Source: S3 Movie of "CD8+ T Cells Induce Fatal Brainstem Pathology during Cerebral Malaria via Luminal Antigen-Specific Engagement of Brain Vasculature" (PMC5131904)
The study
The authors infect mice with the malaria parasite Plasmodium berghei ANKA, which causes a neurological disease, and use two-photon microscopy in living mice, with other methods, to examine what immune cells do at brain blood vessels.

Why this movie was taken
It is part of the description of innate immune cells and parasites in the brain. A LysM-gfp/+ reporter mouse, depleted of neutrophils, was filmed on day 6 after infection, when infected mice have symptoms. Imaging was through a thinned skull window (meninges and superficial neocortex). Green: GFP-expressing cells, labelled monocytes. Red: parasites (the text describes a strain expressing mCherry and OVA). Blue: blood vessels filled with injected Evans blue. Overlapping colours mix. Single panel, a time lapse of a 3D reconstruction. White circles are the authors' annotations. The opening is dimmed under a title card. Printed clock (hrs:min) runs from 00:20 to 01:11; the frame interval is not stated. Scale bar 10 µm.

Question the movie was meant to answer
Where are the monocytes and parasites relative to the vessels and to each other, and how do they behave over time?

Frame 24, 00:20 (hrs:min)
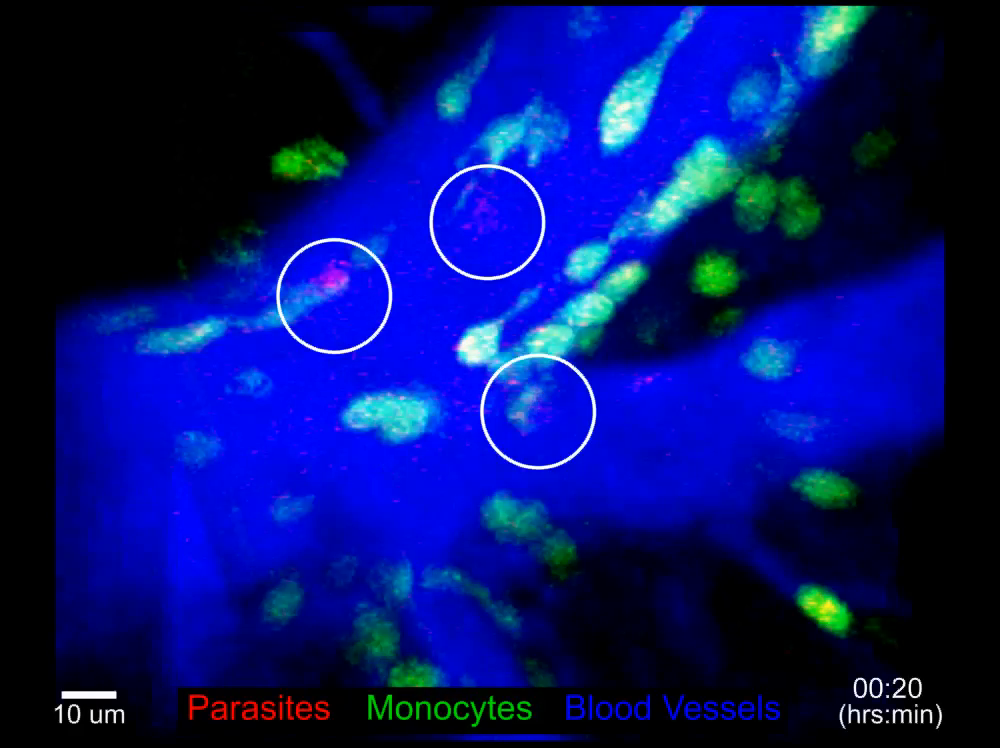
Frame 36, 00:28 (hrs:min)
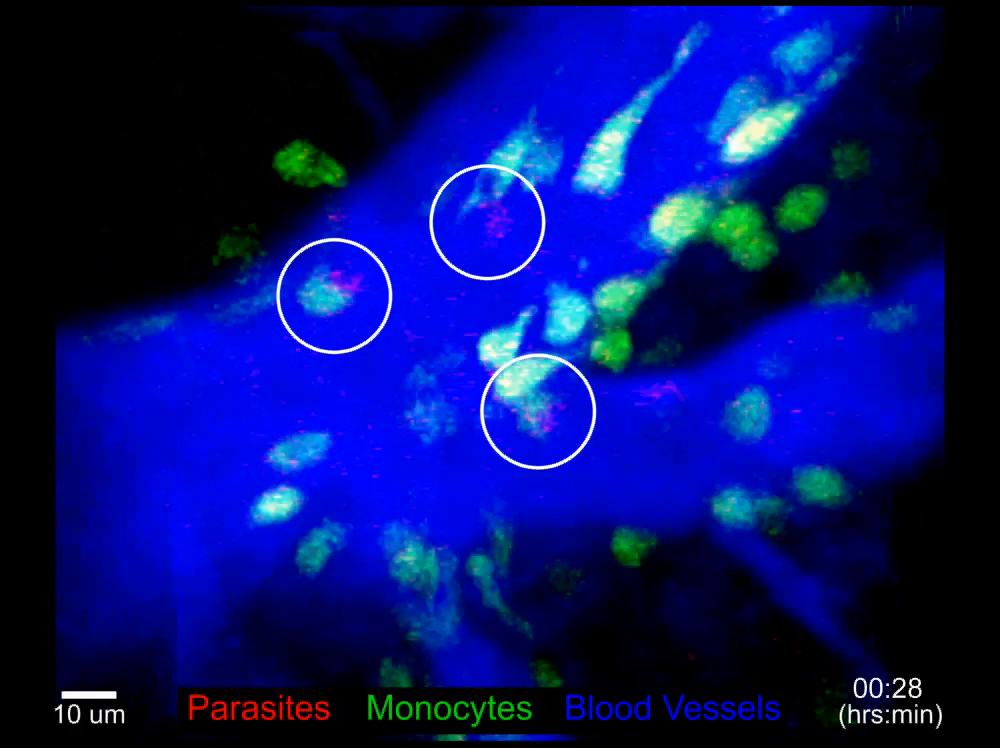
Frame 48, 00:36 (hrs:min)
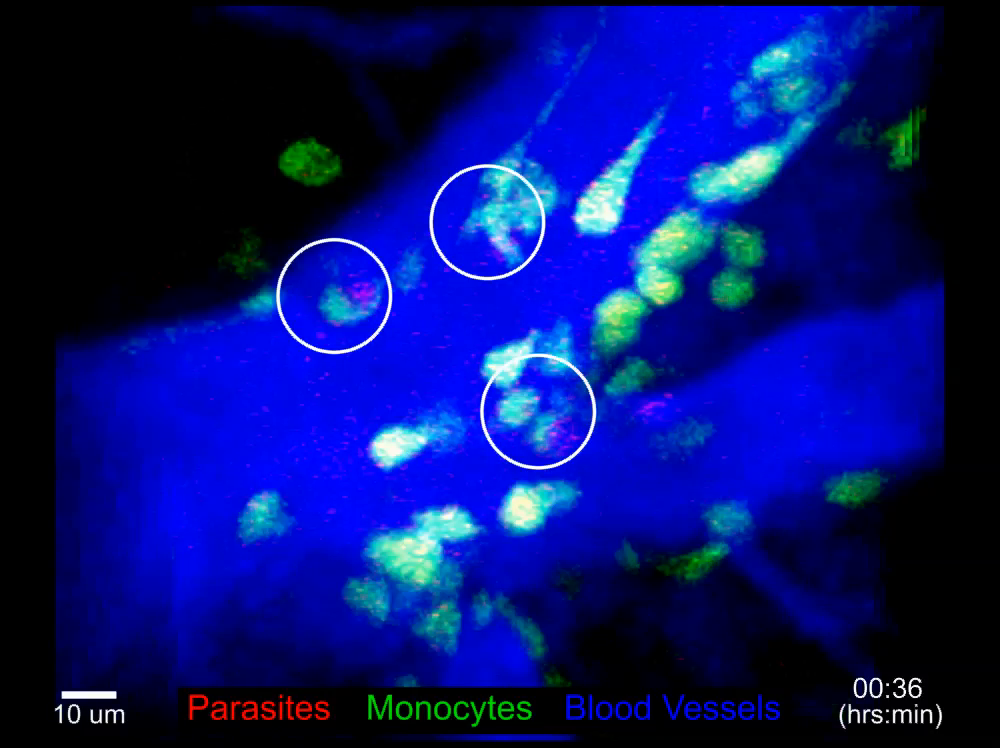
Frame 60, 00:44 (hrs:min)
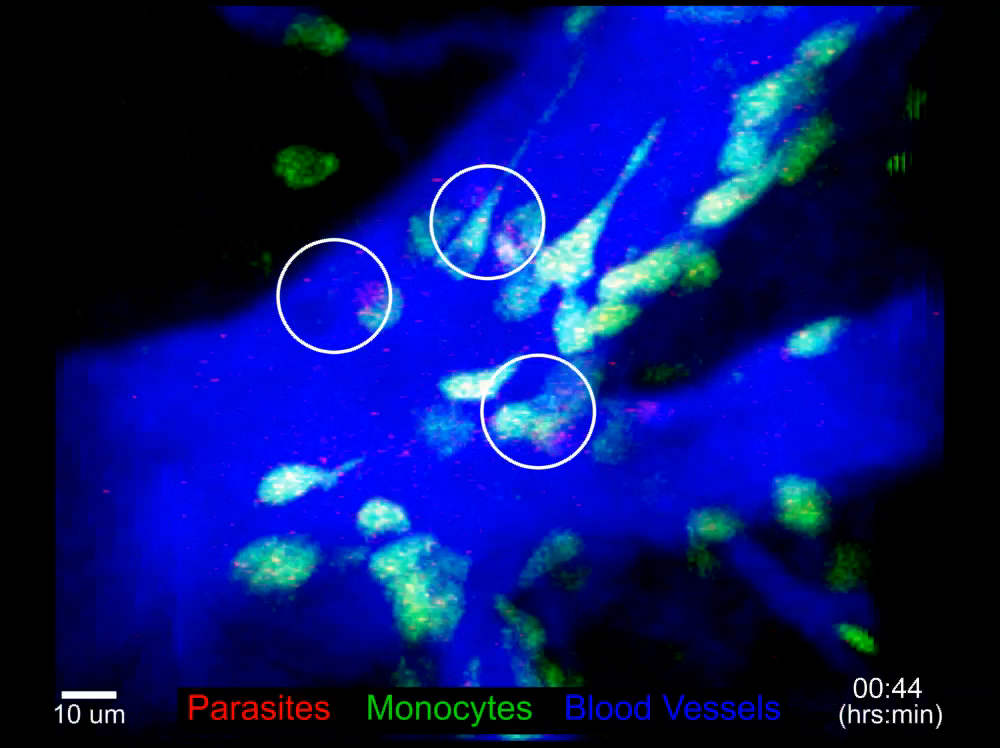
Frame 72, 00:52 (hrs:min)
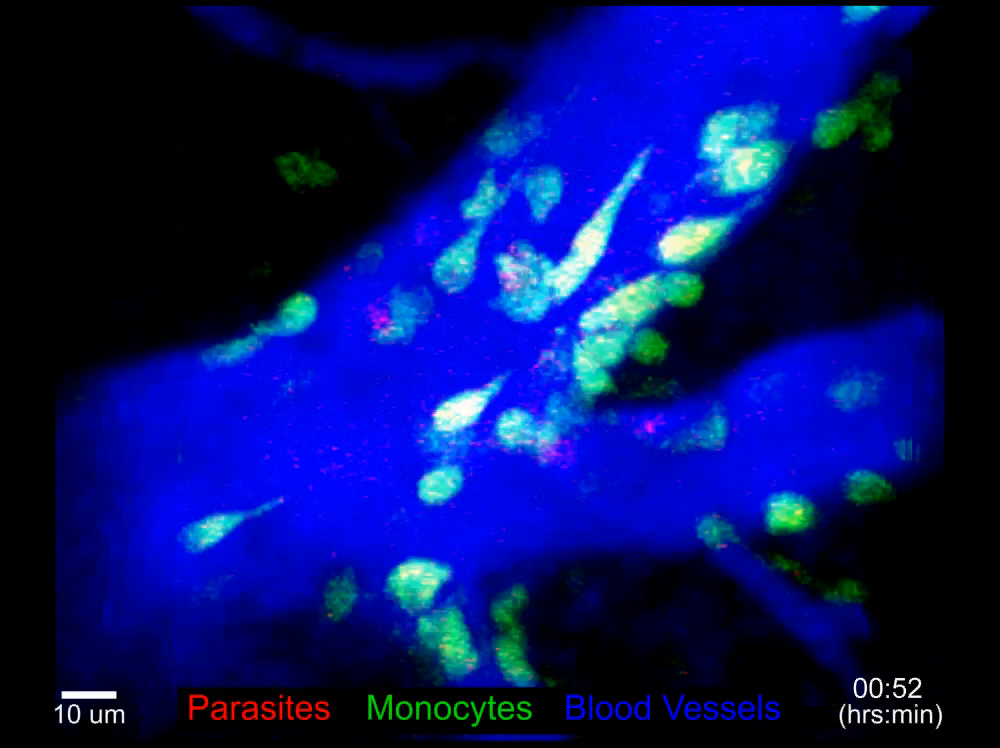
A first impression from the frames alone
The venule moves about 10-20 µm while a GFP cell outside its wall stays almost still. Seen: from 00:20 to 01:10 the wall, the fork and side-branch patches and the small vessels all shift the same way by roughly 10-20 µm (my estimate from the scale bar). The GFP cell beyond the wall shifts only about 2 µm, so the gap between it and the wall widens greatly. The notes call this vessel drift, but sideways drift of the whole sample would carry this cell along. Inference: the cell may sit in a different layer, such as a dural or upper meningeal macrophage held near the skull, while the pial venule and cortex slide or swell beneath it. Brain swelling is known in severe cerebral malaria, so a live shift between layers could matter. Alternatives are the cell crawling by chance in register with the field, non-rigid drift, or a tilted change of focus, which its fading also suggests.

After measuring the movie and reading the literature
Brain vein shifts while a nearby cell stays
In one movie of one mouse, a surface brain vein and its branches shift by roughly 13-18 micrometres in about 50 minutes while one green cell beside it hardly moves and one thin capillary shows no sideways shift, so the field does not drift as one block; depth and cause are untested and slippage of the preparation is the likeliest reason.

Two tests that would decide this cannot be run from the files: the depth of each structure, and a long clip from an uninfected mouse. Layer and cause are therefore untested.

What is seen: in this one movie I followed nine structures. Six moved together with the venule: its outer wall (about 18 um), the fork (13.4 um), the corner where an upper branch joins (12.7 um in the later part alone), a lower-right capillary base (8.4 um) and two lodged red patches (about 11 and 14 um by eye). One GFP cell outside the wall moved only 1.3-2.7 um. One thin capillary near it shows no sideways shift. A second outside cell is ambiguous: it shifted about 4 um before fading, but the venule cuts its outline. So the first reader's observation holds: the field does not drift as one block.

Could the cell simply have crawled against the drift? The capillary argues against that, as the upper branch is carried down over it. Yet the argument has limits. A straight vessel sliding along its length looks still, and boxes placed on this capillary did slide about 4 um along it. The other thin vessel, at lower right, clearly moved. I put a difference between depths at about 65%.

The still cell, the capillary and the second cell fade while other green cells stay bright. That fits tissue leaving the imaged volume as focus changes, but I infer this. The first reader's dural layer is not shown; the one weak hint, how the capillary is cut at the top, points if anything to the deeper side.

Swelling is real in this disease, but slow settling or tilt of an anesthetized mouse under a thinned skull explains the movie more simply. Another day 6 brain drifted about 12 um unevenly. The same paired landmarks were not shown in 0 of 5 other movies to repeat or fail: they were not testable there, and my uninfected comparison is not valid.

Fig 2B shows the widening gap between 13 and 49 min without comment. The nearest paper opened, PMC5595162, describes how to tell the layers apart but, in the passages read, no slip between them.

Verdict: observation confirmed; layered slip plausible; named layer and swelling unproven; preparation drift most likely. Its use is practical: in this movie, changing distance between an outside cell and the wall should not be read as migration.

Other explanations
1. c1 crawls by chance against the drift while the capillary slides along its own axis (20%). Needs two coincidences; the capillary templates allow part of it, and the median patch motion (8.8,11.8 um) is nearly along its axis. Against: fork and notch corners move almost straight down.
2. Pure focus change moving the outline of slanted vessels (5%): would not carry fork, notch and patches.
3. Perspective or rendering (5%): Fig 2B shows c1 nearly fixed between 13 and 49 min while the wall recedes, though it comes from the same data.
4. Tilt or rotation of the whole sample without slip between layers: compatible; included in preparation drift. Stack depth is not given.
5. Sideways strain within one layer: not excluded; lower-right base 8.4 um and fork 13.4 um already show a gradient.
6. Brain swelling: known for this model, but untested here.

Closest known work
Nearest opened: PMC5595162 (passages), thinned-skull meningeal imaging with guidance for telling dura, leptomeninx and parenchyma apart; same preparation type and the layer question, but no slip between layers in the passages returned. PMC4102563 (passages): two-photon imaging in the same disease model, with second-harmonic signal; leukocyte behaviour only. PMC5131904 (opened): same data, motion visible in Fig 2B but not described. What would be left as new is only the measured unequal displacement in this clip. PMC4400075, PMC4643016, PMC10944460 and PMC8490155 were seen as search results only. Brain motion relative to skull is recalled as known but no paper was retrieved.

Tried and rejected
Patch matching over the venule: ambiguous along edges. Template tracking of the thin capillary: moves about 4 um along its axis, contains the wall edge, so it does not settle the matter and partly counts against stillness. Volume-edge cuts as a depth gauge: suggestive only; right-hand limits of deep haze and lower-right capillary move inward. S6 spoiled by dimming dye; S1 uninfected pair not valid. Searches for brain-skull motion found nothing usable.

